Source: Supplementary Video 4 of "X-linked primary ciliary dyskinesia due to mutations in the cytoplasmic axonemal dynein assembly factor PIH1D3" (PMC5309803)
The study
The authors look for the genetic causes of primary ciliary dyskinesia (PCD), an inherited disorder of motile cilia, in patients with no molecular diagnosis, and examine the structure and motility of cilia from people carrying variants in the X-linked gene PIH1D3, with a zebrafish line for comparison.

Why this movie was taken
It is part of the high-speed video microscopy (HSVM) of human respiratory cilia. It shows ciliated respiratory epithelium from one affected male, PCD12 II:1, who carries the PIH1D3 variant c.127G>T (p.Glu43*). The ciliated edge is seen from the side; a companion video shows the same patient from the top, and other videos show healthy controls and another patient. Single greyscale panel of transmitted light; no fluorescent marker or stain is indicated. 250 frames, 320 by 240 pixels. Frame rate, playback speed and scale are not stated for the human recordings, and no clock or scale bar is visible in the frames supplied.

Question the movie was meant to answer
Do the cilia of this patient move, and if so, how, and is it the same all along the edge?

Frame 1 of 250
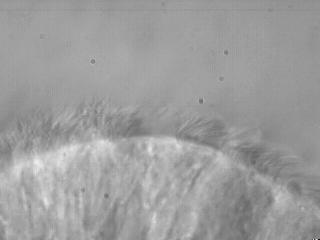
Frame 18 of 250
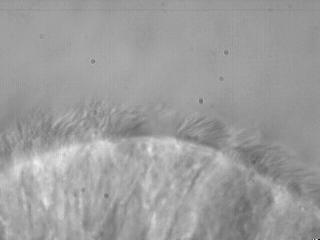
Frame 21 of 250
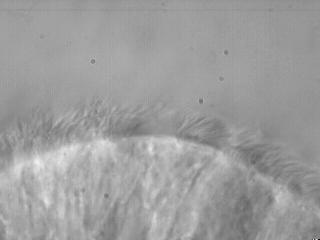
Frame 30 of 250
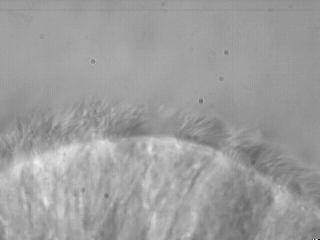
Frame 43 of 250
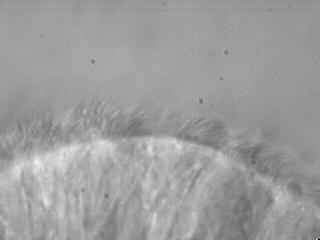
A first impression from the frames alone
Small stroke at a nearly normal pace does not look like simple outer-arm loss. The faster patches repeat about every 39-42 frames, close to the 41 noted for the control, but move about one third as far. Established knowledge: in Chlamydomonas, outer-arm loss mainly lowers beat frequency while inner-arm loss mainly reduces bend amplitude. Reduced range with kept pace therefore points more toward missing inner-arm function, or toward residual outer arms that hold the frequency up. The comparison holds only if both movies share a recording and export rate, which is not stated.

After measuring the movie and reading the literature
Small strokes, but only some keep normal pace
In 4 of 17 rhythmically moving stretches of this patient's ciliated edge the cilia beat as often as in one healthy control but appear to move less, while the other 13 are slower; the paper already reports normal-frequency, disorganised patches and offers the same inner-arm explanation.

Two tests the finding needs cannot be run: pace and stroke in real units, because neither frame rate nor scale is stated, and arm staining of the filmed cells. What follows is in frames and pixels.

In the healthy side view all 22 stretches of edge repeat every 39-43 frames. In the patient 17 of 25 stretches are rhythmic, and only 4 of those 17 keep that pace; 9 take 48-58 frames and 4 take 67-81. The first reader's 39-42 is therefore correct for two places, gap-side and beyond the crest, and wrong as a description of the edge. In the top views the patient is not slower than the control.

Measured stroke is smaller. Texture followed through 41 frames travels 9.9 pixels in the control, 2.5 in the fast gap-side patch and 4.0 beyond the crest. The top view agrees in direction. But when static cilia supply half the contrast, the same method reports 5.7 pixels for a true 13.4, and the longest patient streaks read by eye span about two thirds of the control's. Smaller apparent motion is seen; a threefold loss of true stroke is not established.

The interpretation is the authors' own. They describe static patches beside normal-frequency, jittery ones and suggest that the beating cilia lack mainly inner arms. Their 2015 electron microscopy, 45% outer but 2% inner arms retained, and tomography favour this. Three things go against a simple version. Outer-arm proteins are also markedly reduced. Most rhythmic stretches are slow compared with the side-view control. And in 1989 the cilia were static although 82% retained outer arms, more than on either later date, so retained outer arms do not by themselves preserve the beat.

If both side views ran at 500 frames per second, the fast patches would beat near 12 Hz, close to the tabulated 12.6 Hz. The rate is assumed; shared dust proves only a shared camera.

My conclusion is variable partial loss of both arm types, inner worse than outer, about 55% likely, with overlap exaggerating the stroke deficit. Similar reduced-amplitude beating is known in CCDC39 disease, with inner-arm loss.

What remains outside the paper is narrow. At one boundary in one movie, a 42-frame patch meets a 70-75-frame patch within about 6 pixels, and both rates recur in each half of the recording. Only about 3.4 slow cycles are seen, and whether the patches are different cells is unknown. Filming at a stated rate and scale, then staining the same cells for inner- and outer-arm proteins, would test it.

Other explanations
1. Overlap or out-of-plane beating makes the stroke look small. For: two-layer test, 5.7 of 13.4 px; streaks about 0.7 of control. Against: top view also shows less motion, but shares the overlap problem. About 65% to contribute, 20% as the whole explanation.

2. Frame rate, temperature or magnification differ. For: none stated; cilia reach about 35 px in the patient and 20-25 in control; the two controls differ, 41 and 52 frames. Against: one camera; conditional match to 12.6 Hz. About 20% that this breaks the pace match.

3. Mainly outer-arm reduction varying between cells. For: slow majority of rhythmic bins, low DNAH5 and DNAI2, ODA retention of 45%. Against: control-paced bins; only 2% IDA retention. About 25% as the main cause.

4. Poor sample health or secondary damage. For: static in 1989 despite 82% ODA retained; disordered layer. Against: mixed or jittery beating on two later dates. About 15%.
These causes can coexist, so the figures do not add up to one.

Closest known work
Nearest: PMC5309803 (source; opened): same patient, normal frequency in some patches, same inner-arm reasoning. Left as new: bin counts, a measured but insecure stroke deficit, and one boundary between two rates.
PMC11274998 (opened): CCDC39-deficient cilia are stiff and uncoordinated with reduced amplitude, CCDC40 stiff with rapid flickering; IDA and N-DRC loss. Same kind of small stroke; different genes, with microtubule disorganisation. It cites Raidt 2014, which I did not open.
PMC7608865 (opened): states ODAs matter for high frequency and IDAs for waveform in cilia; not a human test.
PMC12755853 (opened): DNAAF6 (PIH1D3) family with both arms absent and immotile sperm; no residual beat in passages read.
PMC4518667: abstract opening only. PMC5223094: not in the open collection.

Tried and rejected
Per-pixel strongest FFT period: noisy. Largest autocorrelation peak alone: picked 83 for the fast gap-side patch, so a check used the shortest peak within 80% of the highest. Reading 83 as the true beat or as period doubling: unproven. Optical-flow ratio at face value: rejected after the two-layer test. Peak counts at s142: irregular, not used. Band above the cilia as an empty control: not empty. Frame rate from the file header: only PNG frames supplied. First draft called the patches 'one cell apart' and tied the rate step to outer-arm dose: withdrawn, no cell borders or arm content were measured. Not possible here: calibrated hertz and micrometres, and staining of filmed cells.

